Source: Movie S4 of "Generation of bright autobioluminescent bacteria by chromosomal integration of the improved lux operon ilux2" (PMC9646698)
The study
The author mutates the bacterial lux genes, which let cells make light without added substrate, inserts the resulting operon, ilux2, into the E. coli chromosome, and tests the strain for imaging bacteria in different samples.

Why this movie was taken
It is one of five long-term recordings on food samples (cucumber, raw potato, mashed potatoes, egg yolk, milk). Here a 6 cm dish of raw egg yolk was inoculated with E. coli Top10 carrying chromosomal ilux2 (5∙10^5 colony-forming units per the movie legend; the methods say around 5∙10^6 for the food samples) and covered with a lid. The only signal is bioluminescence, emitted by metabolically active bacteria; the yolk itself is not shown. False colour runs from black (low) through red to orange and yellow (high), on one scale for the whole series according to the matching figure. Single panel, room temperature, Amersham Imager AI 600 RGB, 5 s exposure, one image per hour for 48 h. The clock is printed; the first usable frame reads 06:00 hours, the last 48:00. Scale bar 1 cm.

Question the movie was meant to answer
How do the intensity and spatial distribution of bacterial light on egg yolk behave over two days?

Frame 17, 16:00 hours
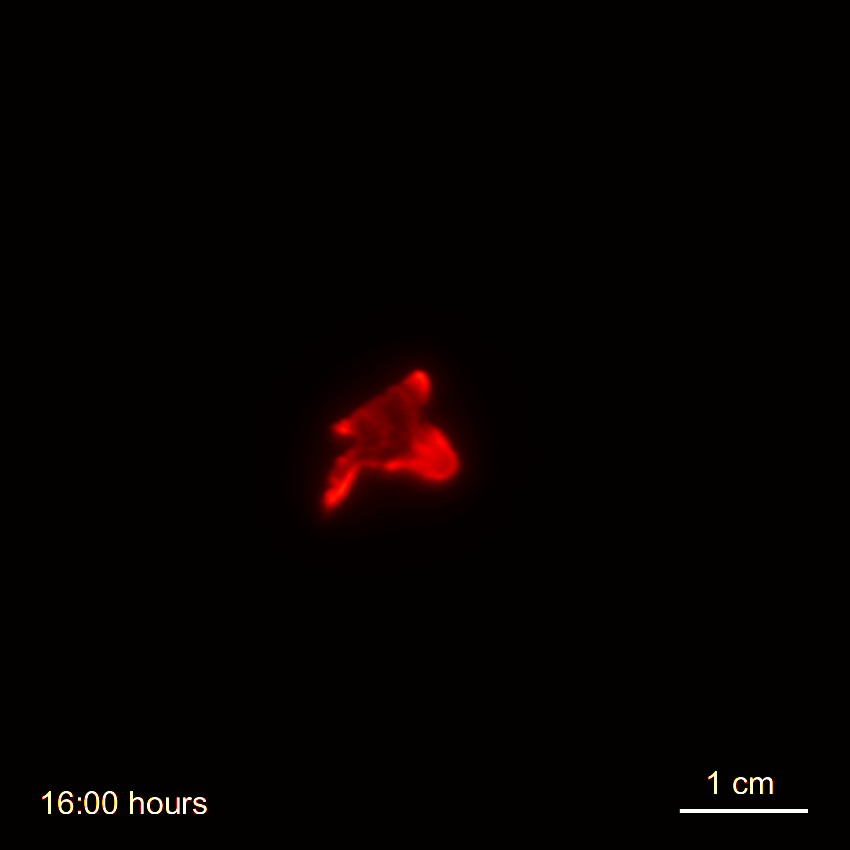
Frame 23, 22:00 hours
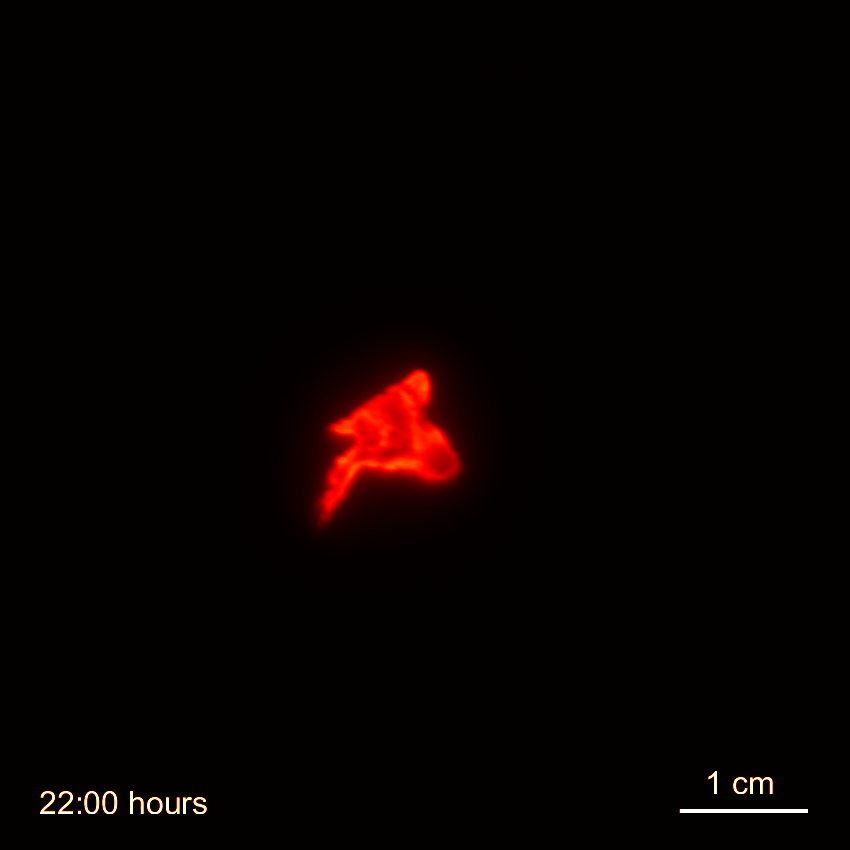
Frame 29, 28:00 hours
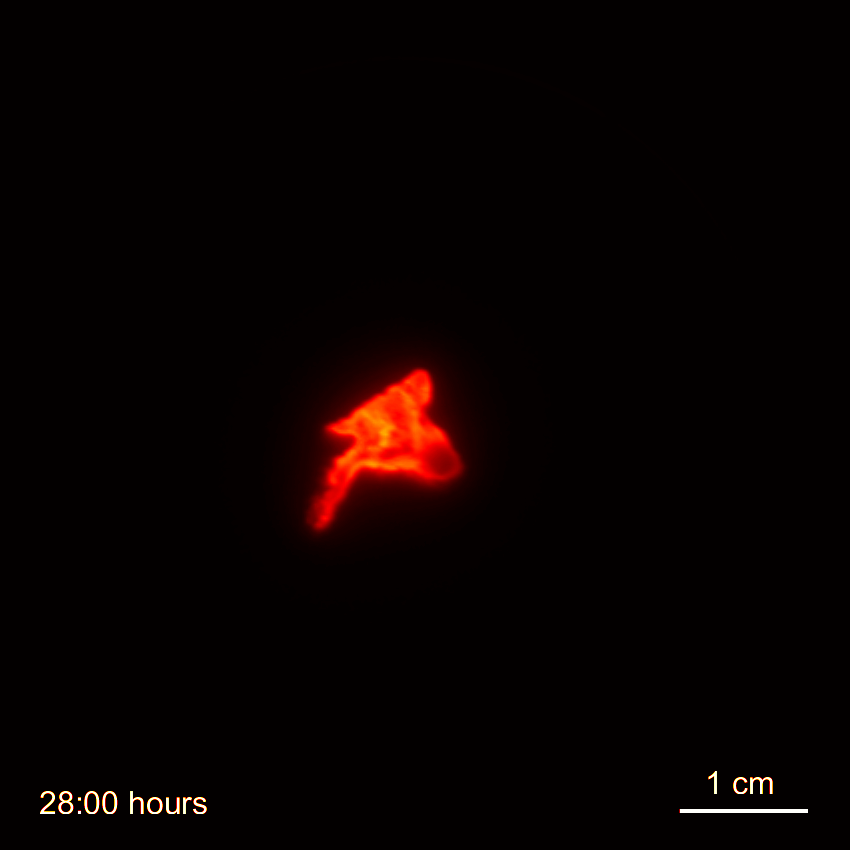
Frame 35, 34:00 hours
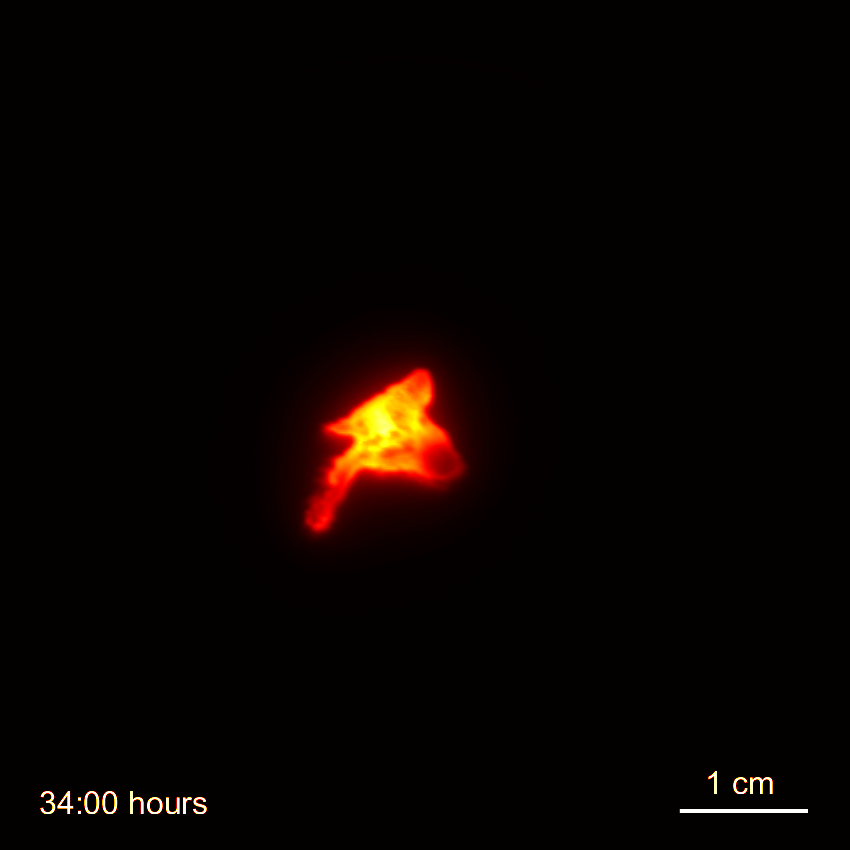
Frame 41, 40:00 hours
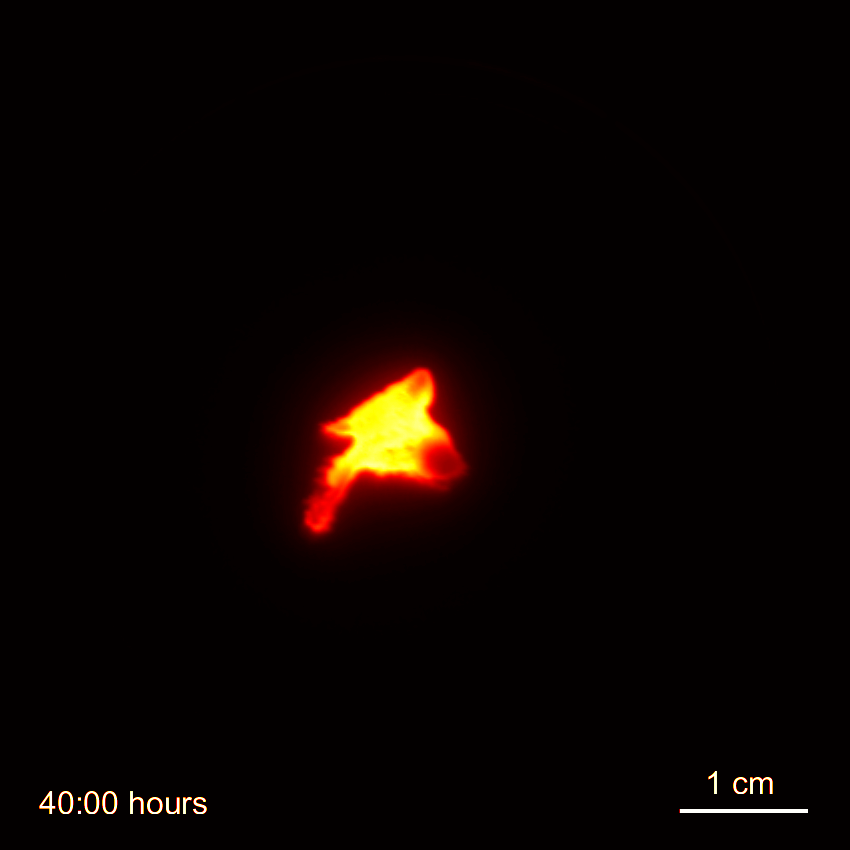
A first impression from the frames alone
Two-stage light curve: near-pause at about 25-27 h, then a second rise confined mainly to once-sparse cells. Seen: the mesh nearly stops gaining around 25-27 h, then rises strongly to 36-37 h, while the broad patch and older tail barely respond. A single growth curve ending in saturation would not show a second rise. Inference: a diauxic-like switch to other yolk nutrients, renewed fatty-acid supply for aldehyde synthesis, or relief of oxygen competition. The regional restriction argues against a camera or temperature change as the whole cause, but such a change could still contribute to the brief pause.

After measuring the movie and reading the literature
Bacterial glow on egg yolk rises twice
In one dish, light from E. coli on egg yolk nearly stopped rising at 25-26 h and then climbed a second time; almost the whole colony slowed and picked up together, and the middle gained most, so something shared by the dish, such as temperature, cannot be ruled out.

Tests that could settle the cause cannot be run on this movie: there is one yolk dish, no temperature log, no cell counts and no chemistry. None of four other foods shows the pattern.

E. coli that make their own light were put on raw egg yolk and photographed hourly for two days. The first reader saw the centre stop brightening at about 25-27 h, then brighten again, while older bright spots hardly responded.

The two stages are real in this dish. Central light gained about 25 units an hour at 18-20 h, 5 at 25-26 h, and up to 57 at 35-36 h. One saturating curve does not fit the mesh; two do. Background, clipping and movement do not explain it.

The regional part of the account does not hold as written. I divided the colony into 178 blocks. All 178 slowed at 25-26 h, and 169 later sped up by more than 2% per hour, with the same count after subtracting long-range scattered light. The size of this speed-up was unrelated to how bright a block had been at 12 h (rank correlation 0.08). The densest 27 blocks braked at the same time and all later brightened, although 6 never regained their first maximum. What differed was the starting rate: dense blocks were already falling, so the same push only brought them back to level, while the centre gained 92% between 27 and 36 h. Only 111 of 178 blocks (94 after scatter subtraction) had a second rise steeper than the first. Within the mesh, gain followed strands already bright rather than dark pores.

This also overturns my own first reading, that the second phase travelled from sparse centre to dense spots. The 31 h troughs in dense spots are where falling and rising rates cancel, not a later start.

So a shared driver must be taken seriously. Room temperature is the simplest; a pool of nutrient, gas or waste shared by the colony is the biological alternative. The speed-up is larger deep inside the colony (0.59), which a pure temperature factor need not give. I put the culture's own second phase at about 50%, a temperature-like cause at about 35%, and a diauxic nutrient switch specifically at about 25%. Fatty-acid supply is a guess.

The paper reports a maximum after 24 h and centre-first decay, but no pause or second rise; Figure 8d ends at 24 h, and the supplement adds only a legend. Staged light from lux E. coli as nutrients change is known in liquid. What remains is an unreplicated new setting, of modest interest.

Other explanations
A. Dish-wide environment, chiefly slow room-temperature change: about 35% as main cause of the second rise, about 55% for the sharp 25-26 h brake. For: 178/178 blocks brake together, 172/178 accelerate together, increment independent of density, median rate peaks at 36-37 h and falls in 99% of blocks next hour; room temperature unlogged. Against: increment varies with depth; common course explains only 34-50% of rate variance. My earlier argument that unequal gain excludes a shared driver was too strong: a shared added rate on unequal starting rates gives unequal gain.
B. Camera, exposure or display: about 5%. Background constant, no shift, no clipping, slow course. Rates in mashed potato and milk also bend near 25-26 h, but in opposite directions; the recordings' real clock times are unknown.
C. Scatter: rejected as the cause; counts survive long-range subtraction (169/178), but short-range scatter is not removed and it does inflate the patch.
D. Staggered single growth curves, no switch: about 10-15%. For: inverse gain to early level (-0.72). Against: a synchronous minimum in 168/178 blocks and dense blocks restarting.
E. Settling, drying or altered transparency of yolk: about 10%, untested. Causes can combine, so figures overlap.

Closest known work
PMC9496673 (opened by passages), nearest: constitutive rrnB P1-luxCDABE E. coli in liquid gives staged light over 48 h, including drops and re-rises tied to glucose/acetate/xylose use and stringent response. Same: organism, lux, stages without inducer. Differs: defined liquid, plasmid, no space. 
PMC9139025 (opened by passages): Cd-induced lux E. coli with one to four peaks depending on nutrients; inducible, liquid. 
PMC8579308 (opened by passages): E. coli colonies with spatial alanine cross-feeding; no lux. 
PMC9646698 (source, opened): late maximum and centre-first decay. 
Not opened: PMC10425510 (diauxic lag model), PMC13653967 and PMC13243923 (Salmonella growth in yolk). What is left as new: one dish of two-stage light on yolk with colony-wide timing. My few searches found no such report; that is not proof of absence.

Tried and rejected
Own earlier reading 'starts in the sparse interior at 26 h, reaches dense spots at 31 h': withdrawn, as the rate minimum is at 25-27 h in 168/178 blocks and in 27/27 of the densest (21/27 after scatter subtraction). 'Second rise confined to once-sparse cells': rejected. Drift, clipping, background change: not found. Single Gompertz/Richards curves: rejected for the mesh; two-component fits to patch and tail are not meaningful since those curves fall first, and two components add parameters (AIC 212 to 103 in the mesh). The 25-26 h step alone: adding 2.4 % back leaves the inflection. Common equipment signature across movies: inconsistent sign. The 'total' curve in a check had a wrong background offset (negative early), so it is not used.

